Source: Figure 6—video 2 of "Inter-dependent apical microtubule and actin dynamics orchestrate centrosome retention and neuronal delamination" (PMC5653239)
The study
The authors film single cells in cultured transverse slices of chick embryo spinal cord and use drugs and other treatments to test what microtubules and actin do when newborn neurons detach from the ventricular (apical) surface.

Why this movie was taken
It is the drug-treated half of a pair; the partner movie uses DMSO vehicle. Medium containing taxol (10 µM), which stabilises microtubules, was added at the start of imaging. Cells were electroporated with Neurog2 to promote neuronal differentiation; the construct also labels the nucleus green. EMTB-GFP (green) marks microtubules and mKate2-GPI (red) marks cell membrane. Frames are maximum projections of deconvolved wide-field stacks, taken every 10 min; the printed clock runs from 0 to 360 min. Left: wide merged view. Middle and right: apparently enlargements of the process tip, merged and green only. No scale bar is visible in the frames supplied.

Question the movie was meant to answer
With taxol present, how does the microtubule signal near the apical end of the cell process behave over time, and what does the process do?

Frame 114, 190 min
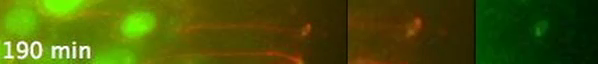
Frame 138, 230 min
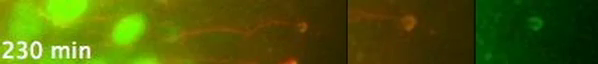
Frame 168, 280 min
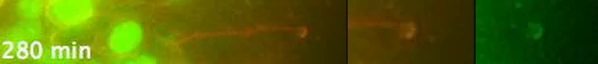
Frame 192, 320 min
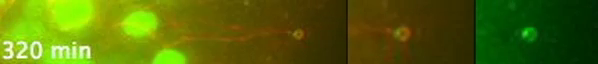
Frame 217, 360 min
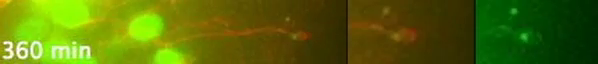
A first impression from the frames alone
A bright microtubule spot seems to change position around the rim of a microtubule ring. Seen: EMTB-GFP forms a ring (230, 260-270, 320, 340 min) plus a separate compact spot. The spot is basal at 220 min, toward the side or outer edge at 240, basal at the shaft mouth at 320, lower-basal at 330, at the lower rim at 340 and basal again at 360. Known: the apical microtubule wheel in this epithelium is nucleated by the centrosome (PMC7892903). Inference: the spot could be a centrosome or microtubule aster that roams the cortex without settling into, or completing, its passage into the shaft. Stabilised microtubules might permit gathering but not commitment to one exit point. Endfoot rotation, or different rim segments brightening in turn, would look similar, and 10-min sampling cannot show a path.

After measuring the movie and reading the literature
Bright microtubule patch shifts within one taxol-treated endfoot
In one taxol-treated cell, a bright microtubule patch stands out at 9 of 15 time points on a ring about 2 micrometres wide, usually on the shaft side, but it cannot be shown to be one travelling object, an effect of taxol, or the centrosome.

What is missing comes first. This is one cell. No other taxol movie here carries the microtubule label, no centrosome or junction marker is present, and time and depth sampling are coarse. Whether the patch is the centrosome, whether it travels, and whether taxol matters could not be tested.

A newborn spinal-cord neuron detaches by tightening a ring of actin and microtubules at its apical endfoot while the centrosome passes through. The first reader saw a bright microtubule spot in different places around that ring and proposed a roaming centrosome.

Seen: a compact patch stands out at 9 of 15 time points from 220 to 360 min, and a ring-like signal at several. No patch stands out at 230 or from 250 to 290 min, so the early and late patches cannot be linked. At 8 of 9 spot-like points from 180 min whose position is measurable, it is in the shaft-side half. From 300 to 360 min it is present at all seven points and between 320 and 350 min shifts by 0.4-0.8 um relative to the endfoot. This is movement of a maximum within one side, not a circuit of the rim. Steps are no smoother than shuffled order (P=0.14-0.35), with little power. Merged and green-only panels agree at 8 of 9 spot points but only 11 of 19 points overall.

Inferred: an unevenly bright ring, with bundles at the shaft mouth, sampled by sections 1.5 um apart, about 60%. Against this, the late patch is strong and persistent, and a neighbouring particle does not flicker in step. 

The centrosome reading keeps about 20%. In the one untreated cell with both labels, the centrosome and microtubule maximum are 0.7-1.7 um apart at 10 of 14 points, but near the resolution limit at 4 of 14 and visibly overlapping at 140 min. In the one taxol centrosome cell the centrosome stays and shifts slightly, clear at 27 of 36 points. That supports the possibility without identifying this patch.

Untreated movies do not show a roaming spot on an open ring (0 of 2 judged), but an off-centre maximum occurs without drug at 6 of 68 points in one. No taxol effect is claimed.

Fig 6B of the source pictures this cell, with ring and late shaft-side patch, and plots intensity only. The ring, tunnel and blocked passage (4 of 24 cells pass) are already published. The nearest outside paper opened, PMC2586653, reports a peripheral centrosome in taxol-treated T cells. What is left as new is small: the patch's changing place in one cell.

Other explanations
(1) Centrosome or aster shifting in the endfoot, about 20%. For: in the one taxol centrosome cell, PACT-TagRFP stays at the endfoot and changes place in it (by eye, crops on a hand-set path). In the one cell with EMTB and PACT (untreated, Fig 8 v2) the two visibly overlap at 140 min, and 4 of 14 sampled points are within about 0.65 um (18-26 px), near the resolution. Against: at 10 of 14 the peaks are 28-67 px apart, about 0.7-1.7 um, and at 10 of 14 the centrosome lies apical of the EMTB peak, so in that cell EMTB maximum is a poor proxy. Channel offset was not measured. In the taxol centrosome cell a red spot is clear at 27 of 36 points and then fades toward background, whereas the EMTB spot is lost for 50 min and returns; different labels, so weak evidence.
(2) Rotation or tilt of the endfoot carrying a fixed bright segment, about 10%. The outline goes from elongated to round. The membrane peak stays at +121 to +158 deg at 10 of 19 points while green differs, against rigid rotation; but it coincides with the green peak at 220, 330 and 360 min, and display mixing (blue 68-93 at 220 and 330) makes red unreliable. No junction marker, so not tested.
(3) Display or codec artefact alone, about 5%: opposed by stable repeats, but not excluded by two panels from one source, which disagree at 8 of 19 points. Remaining 5%: unknown.

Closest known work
PMC5653239 (source, opened at passages and figures): same cell, drug, ring and late shaft-side patch pictured; centrosome passage blocked in most taxol cells. Left as new: only the point-by-point change in place of the brightest patch, in 1 cell, cause unknown. PMC2586653 (opened at passages): micromolar taxol makes the T-cell centrosome peripheral; there the centrosome is identified, here it is not; roaming on a ring not found in passages read. PMC7892903 (opened at passages): review citing this wheel and a mammalian ring; no spot movement found. PMC7252506 (opened at passages): cilium remodelling after abscission in chick; no such spot found. PMC8995095 (search listing only): endfoot protrusions.

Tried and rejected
Within-repeat codec jitter: rejected. Continuous path: not supported, low power. Field-wide focus change: not supported, tested only 30-170 min, although both structures brightened at 100 min. Agreement of panels as a general control: weakened, 8 of 19 disagree. Step-to-step brightness, untreated 11% vs taxol 32% median: not used as a drug effect, because cell, patch shape, expression and clock differ. Red-green overlap: unusable because of display mixing. Automatic peaks at 70 and 160 min fell on the neighbouring particle and were discarded. A check labels after 290 min were 10 min late; corrected in a check. Clustering R values (0.68; 0.80) include points with r near 1 px and a post hoc cutoff, so the 8 of 9 count is preferred.

